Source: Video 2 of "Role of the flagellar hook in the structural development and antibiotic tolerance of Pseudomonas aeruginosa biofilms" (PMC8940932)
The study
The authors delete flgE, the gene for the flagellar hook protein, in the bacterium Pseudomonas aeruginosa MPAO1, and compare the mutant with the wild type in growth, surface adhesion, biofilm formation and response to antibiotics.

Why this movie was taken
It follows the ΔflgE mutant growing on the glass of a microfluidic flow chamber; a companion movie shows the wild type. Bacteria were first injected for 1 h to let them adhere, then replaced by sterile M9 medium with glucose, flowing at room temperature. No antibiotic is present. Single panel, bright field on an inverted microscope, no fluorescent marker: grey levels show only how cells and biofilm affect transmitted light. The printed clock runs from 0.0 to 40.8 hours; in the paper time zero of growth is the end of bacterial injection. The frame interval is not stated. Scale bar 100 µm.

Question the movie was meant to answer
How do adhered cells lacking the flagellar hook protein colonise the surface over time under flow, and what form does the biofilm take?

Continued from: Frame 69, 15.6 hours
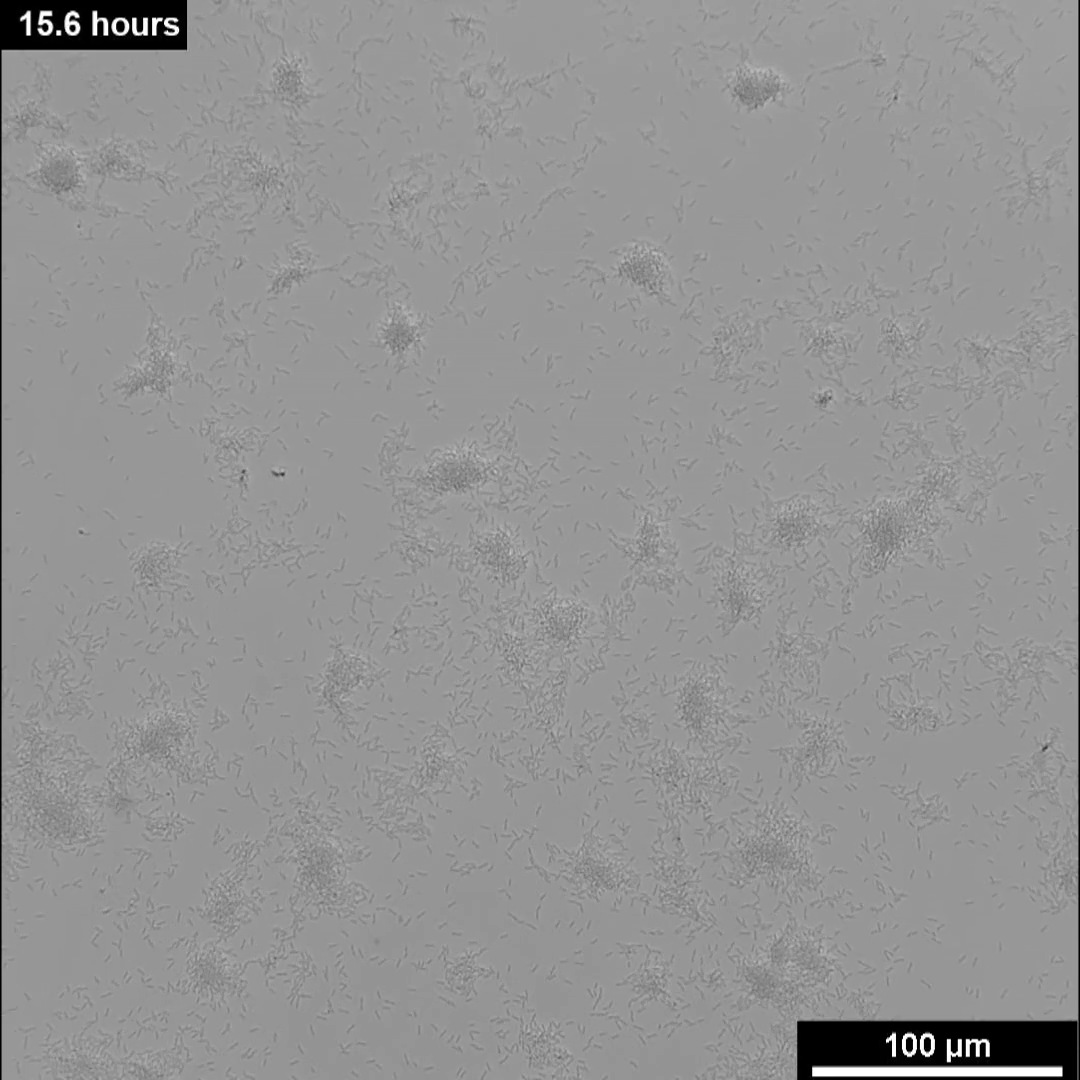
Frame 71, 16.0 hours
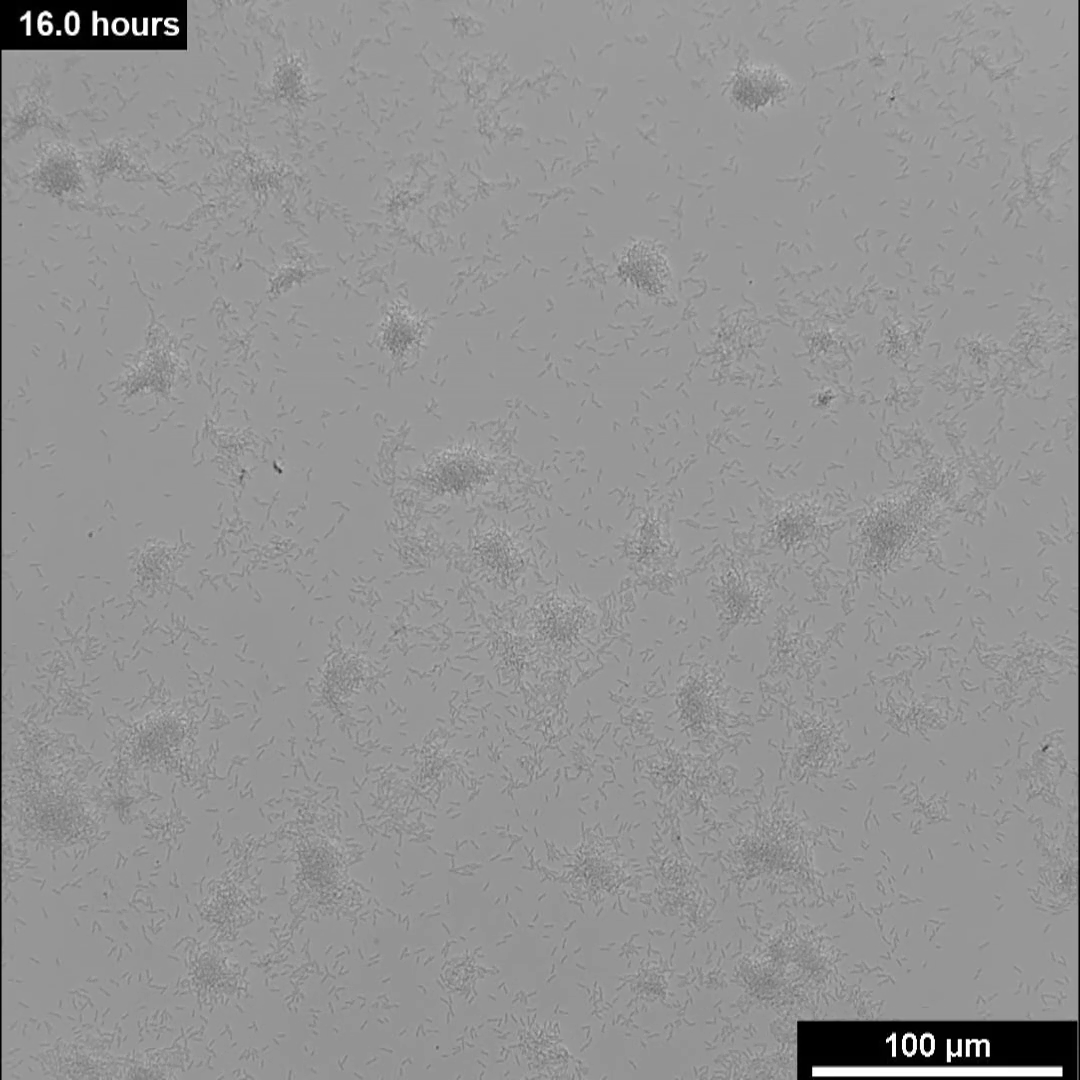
The ΔflgE biofilm keeps its anchored clones in place while the cells at their edges rearrange. Over 24 minutes the dense cores hold their positions and broad outlines with little darkening. At the estimated generation time, cell number should rise only about 10–15%, so this interval adds little evidence for or against stacking.

The strands are mostly less durable, and they change in both directions. Some reaching from clones shorten or break up, and one clone sends out a thin strand that is gone within about ten minutes. Another clone's strand instead closes up into a continuous chain and persists. Such changes are too fast to be explained by growth, so rods must be moving, joining or detaching. This makes overgrowth a less likely explanation for the starburst clone's lost strands, though it does not separate withdrawal from release.

Many lone rods between clones have also changed place or angle without an obvious rise in coverage. Arrivals, divisions and departures may be nearly balanced here, with type IV pili or flow probably driving the reshuffling.

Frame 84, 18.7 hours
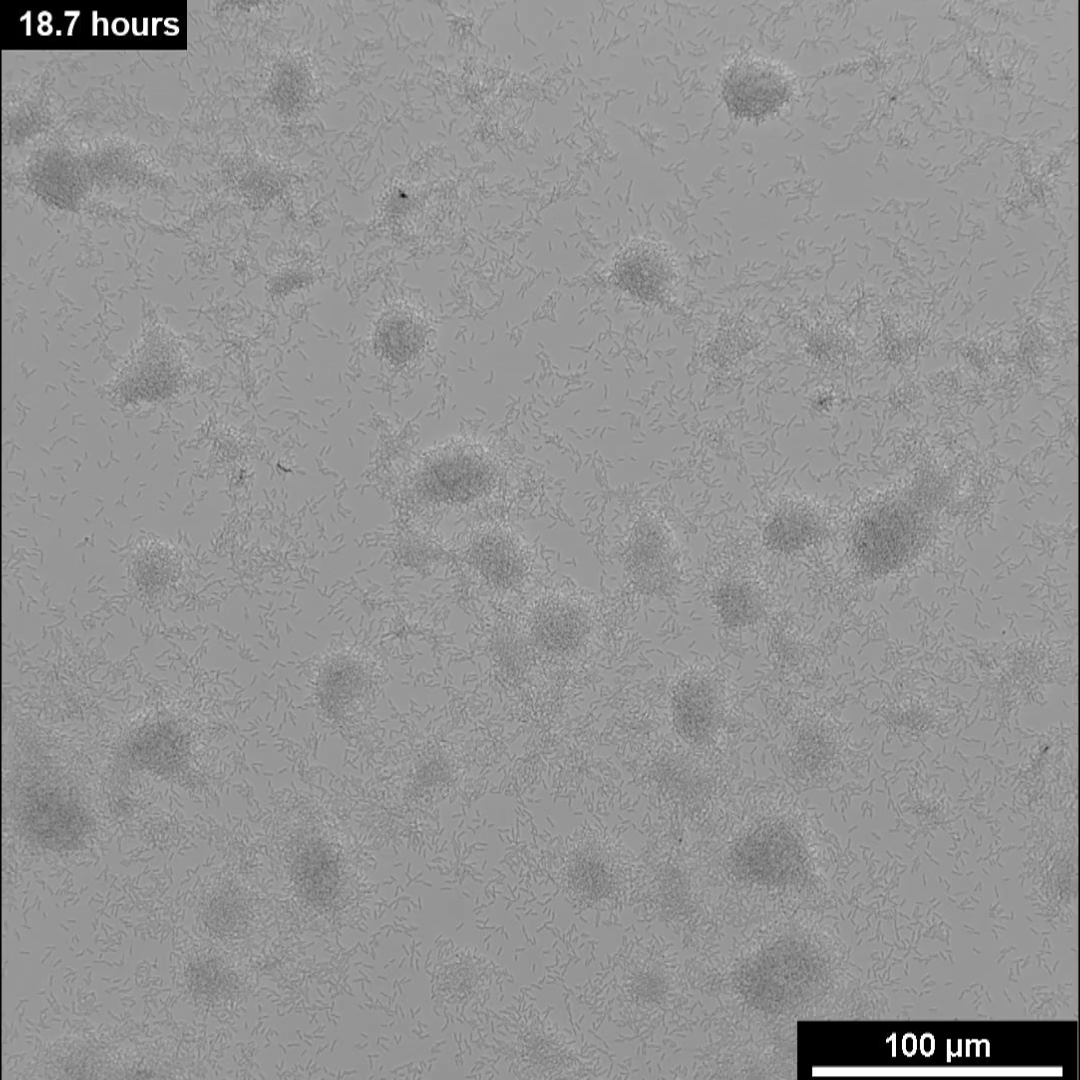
The ΔflgE clones are maturing into rounded, multilayered mounds. Their cores darken progressively over 2.7 hours while rods on nearby glass remain resolvable, so a focus change alone is an unlikely cause and the case for stacking is stronger. The isolated mound widens from roughly 19 to 28 µm, more than twofold in area. Cell number should rise about 1.9- to 2.5-fold at the estimated generation time, so the spread of the mound alone would use up the expected daughters. As it also thickens, it probably keeps nearly all of them, and may divide faster than estimated or gather rods from the surrounding glass.

Ragged outlines also smooth out. One multilobed clone fills the gaps between its lobes to become a single mound by about 18 hours, and several starburst edges become rounded. Growth into gaps, cohesion through matrix or pili, and flow trimming loose rods could all contribute. Some looser patches now form darker centres too, so weak cohesion earlier did not prevent piling up.

Between mounds, rods become denser, especially where clones are crowded, and link neighbours through a sparse surface layer. Local shedding and resettlement would fit this pattern, as would division on the glass.

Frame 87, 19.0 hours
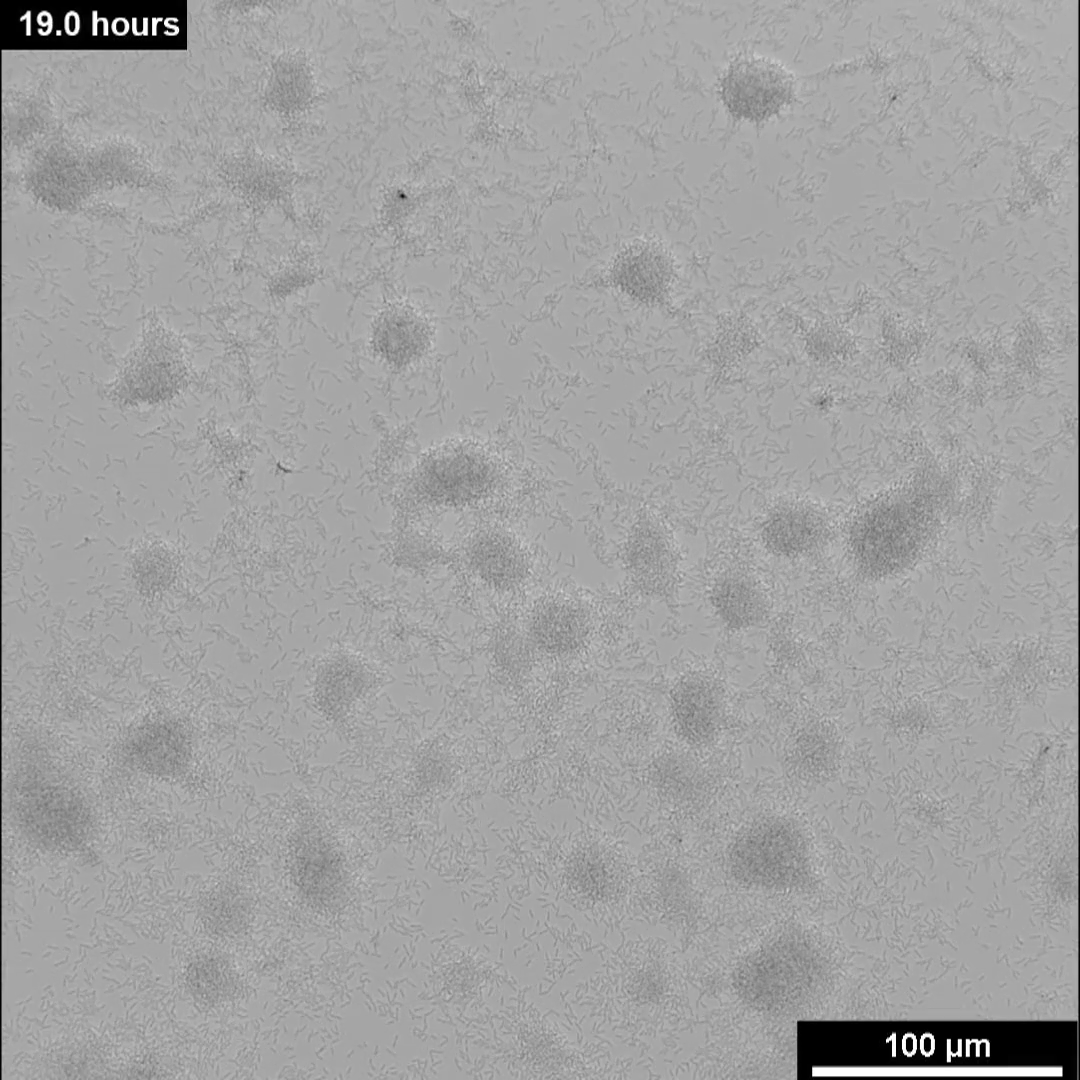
The ΔflgE mounds stay anchored while their outer cells keep rearranging in both directions. Over about 18 minutes the dense cores hold their positions and nearly the same footprints. At the estimated generation time, cell number should rise only about 7–11%, too little to judge stacking. The cores look slightly paler, but the whole field brightened, so this is not evidence of thinning.

At the margins, one mound loses much of its curved side tail and becomes more compact, while a neighbour gains a short strand within minutes and keeps it. Another patch grows a more starburst-like edge, and a small star-shaped cluster between mounds loosens. Growth is too slow to build or remove such strands, so existing rods must be moving, detaching or being pulled by flow. Rounding is therefore not a one-way maturation: edges can become ragged again. Pilus-driven crawling and flow both remain possible, and the surface layer between mounds shows no clear net gain.

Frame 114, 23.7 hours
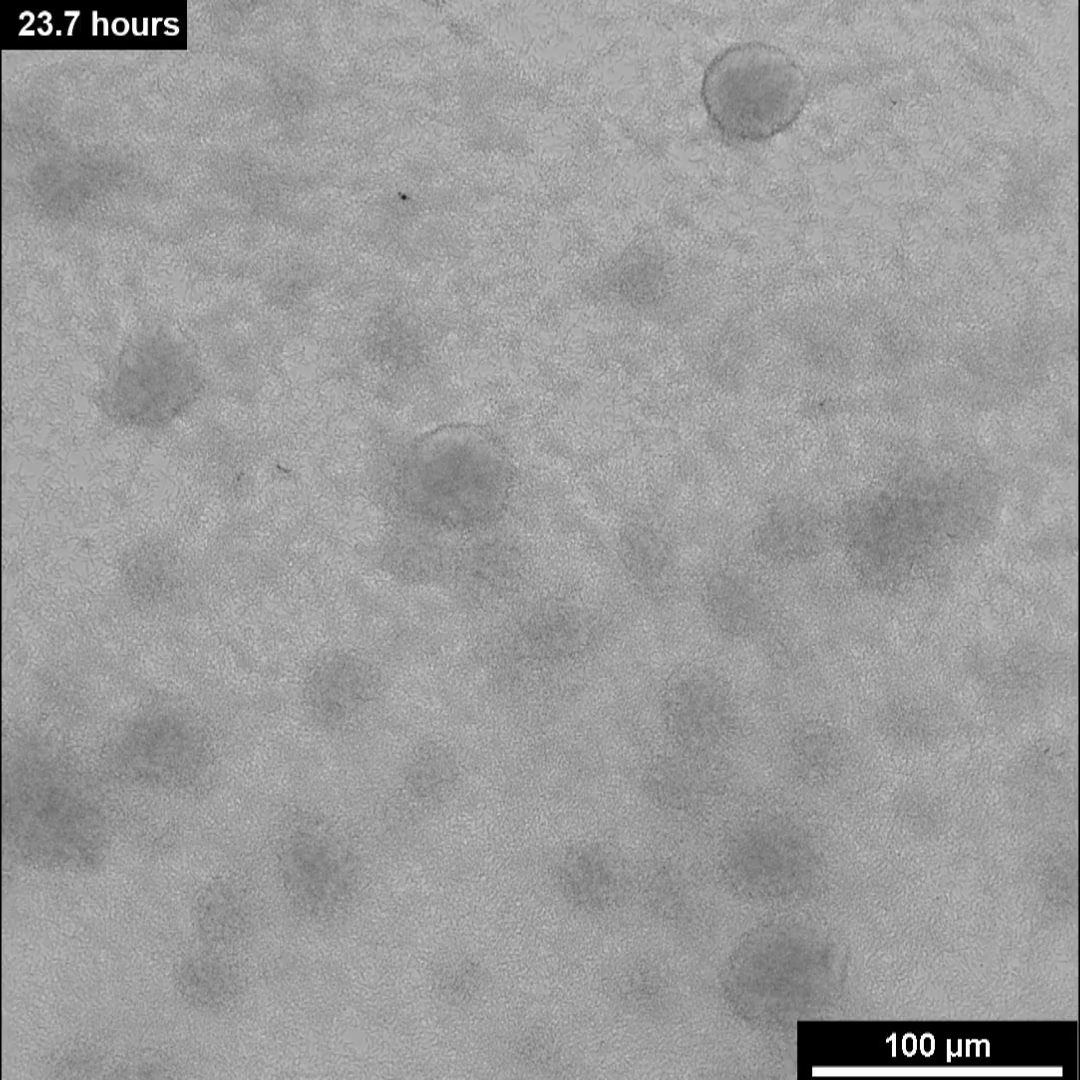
The ΔflgE biofilm is closing over the glass: the sparse layer between mounds becomes a nearly continuous carpet, leaving only small pale gaps, mostly away from the crowded region. Filling is gradual, and the crowded side closes first. At the estimated generation time, cells would multiply about three- to fivefold in 4.7 hours, so division of settled rods could explain much of it, with resettlement contributing. Arrivals and births now clearly outpace departures.

The mounds stay anchored but diverge. The isolated one widens from about 28 to 40 µm and, from roughly 21 hours, gains a smooth, sharp rim around its dark core; the large central mound follows. This suggests domes bulging above, perhaps overhanging, the carpet, with matrix probably rounding them. If shape were preserved, doubled area would mean nearly threefold volume, close to expected growth.

Several smaller mounds instead fade into their surroundings. The thickening carpet probably lowers their contrast, but flattening or cell loss is possible.

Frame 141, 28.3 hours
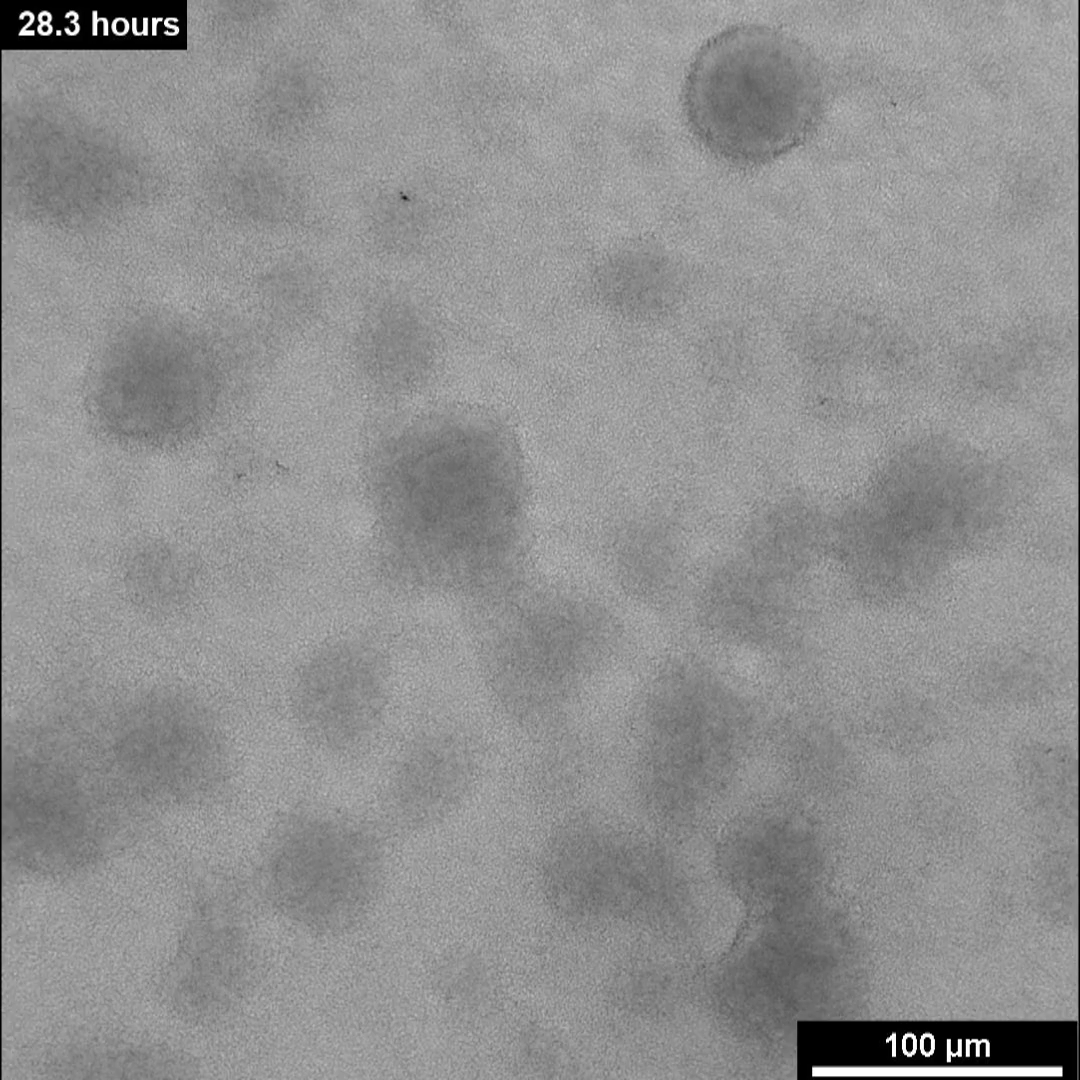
The ΔflgE biofilm is shifting from separate mounds to merged ones, as anchored clones grow into their neighbours. Centres barely move while the gaps between them fill over hours, so expansion explains fusion better than migration. Two pairs become elongated masses, the large central mound absorbs the looser growth beside it, and two big neighbours join by about 26 hours, leaving a sharp notch. Matrix probably holds these junctions together.

The isolated mound widens steadily from about 40 to 55 µm and darkens. If shape were preserved, its volume would rise about 2.6-fold, at or just below the three- to fivefold expected from the early generation time. Oxygen or glucose shortage inside, or shedding, could explain any shortfall, but height is unknown.

Several mounds that had faded are now broader and darker, which makes flattening or loss unlikely for them; a few others stay faint. The central mound's sharp rim blurs, perhaps from loose cells around it or from thickening beyond the focal plane. Rods in the carpet are no longer resolvable, so its growth cannot be judged.

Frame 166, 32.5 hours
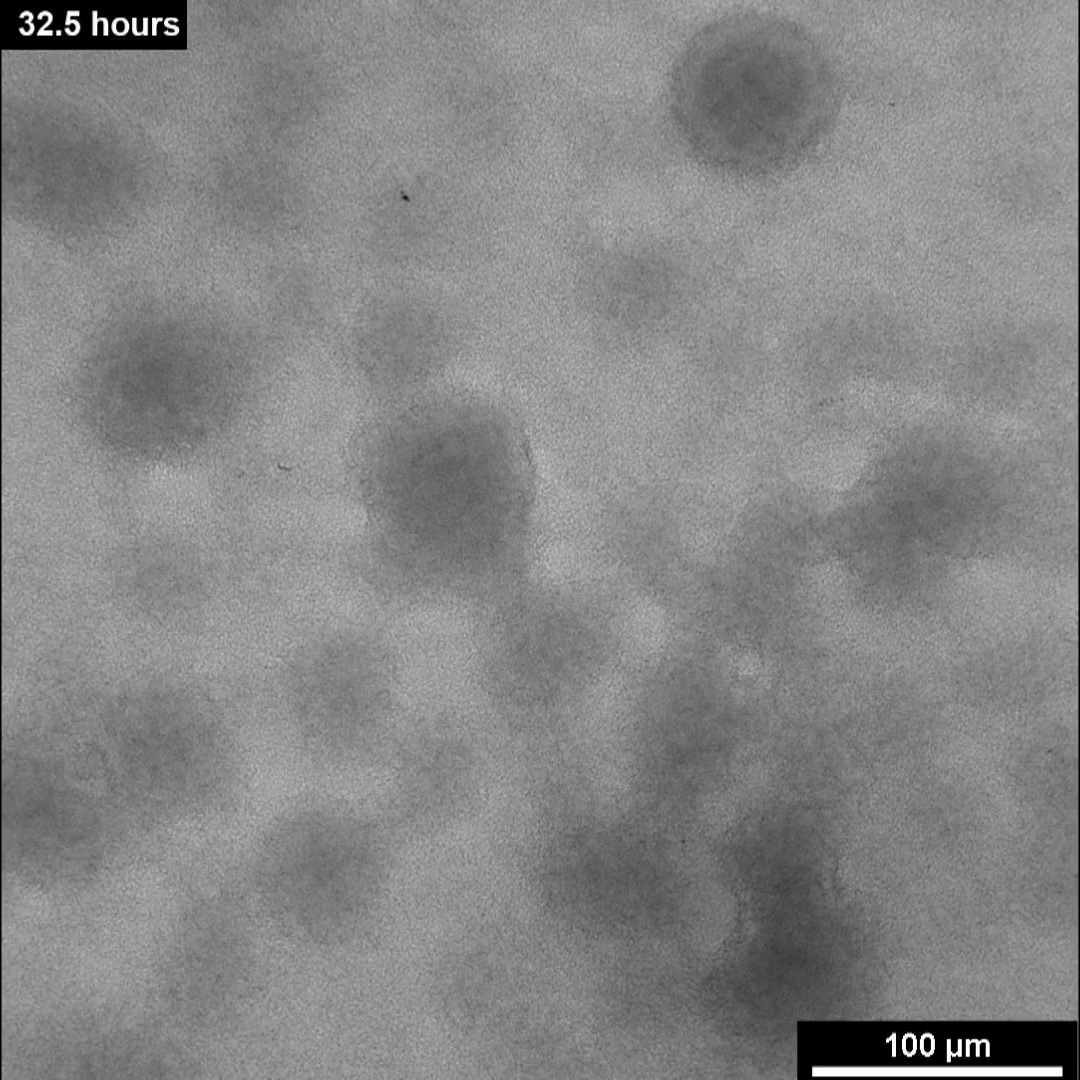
The large ΔflgE mounds keep growing in place and are becoming thicker, while the gaps around them narrow but do not all close. The isolated mound widens steadily from about 55 to 67 µm. Its diameter has gained roughly 2.5–3 µm per hour since about 19 hours, a constant advance rather than an exponential one. If shape were preserved, its volume would rise about 1.8-fold, against 2.6- to 4.3-fold at the early generation time. This fits growth limited mainly to an outer shell, as oxygen consumption creates steep oxygen gradients inside other P. aeruginosa biofilms (PMC9123002), though steady shedding could also slow expansion.

The fused pair darkens most, and its notch becomes ragged and partly filled, so the junction is consolidating. The central mound regains a sharp edge on one side, so its earlier blurring was not lasting.

Between crowded clones, small pale patches stand out more because their surroundings darken while most of them hardly change. These sites were already under the carpet and still show its fine speckle, so they are probably thin biofilm that is not thickening rather than emptied glass, although refraction beside thick mounds could brighten them. Smaller mounds hold position but look hazier, probably because the biofilm around or above them scatters more light.

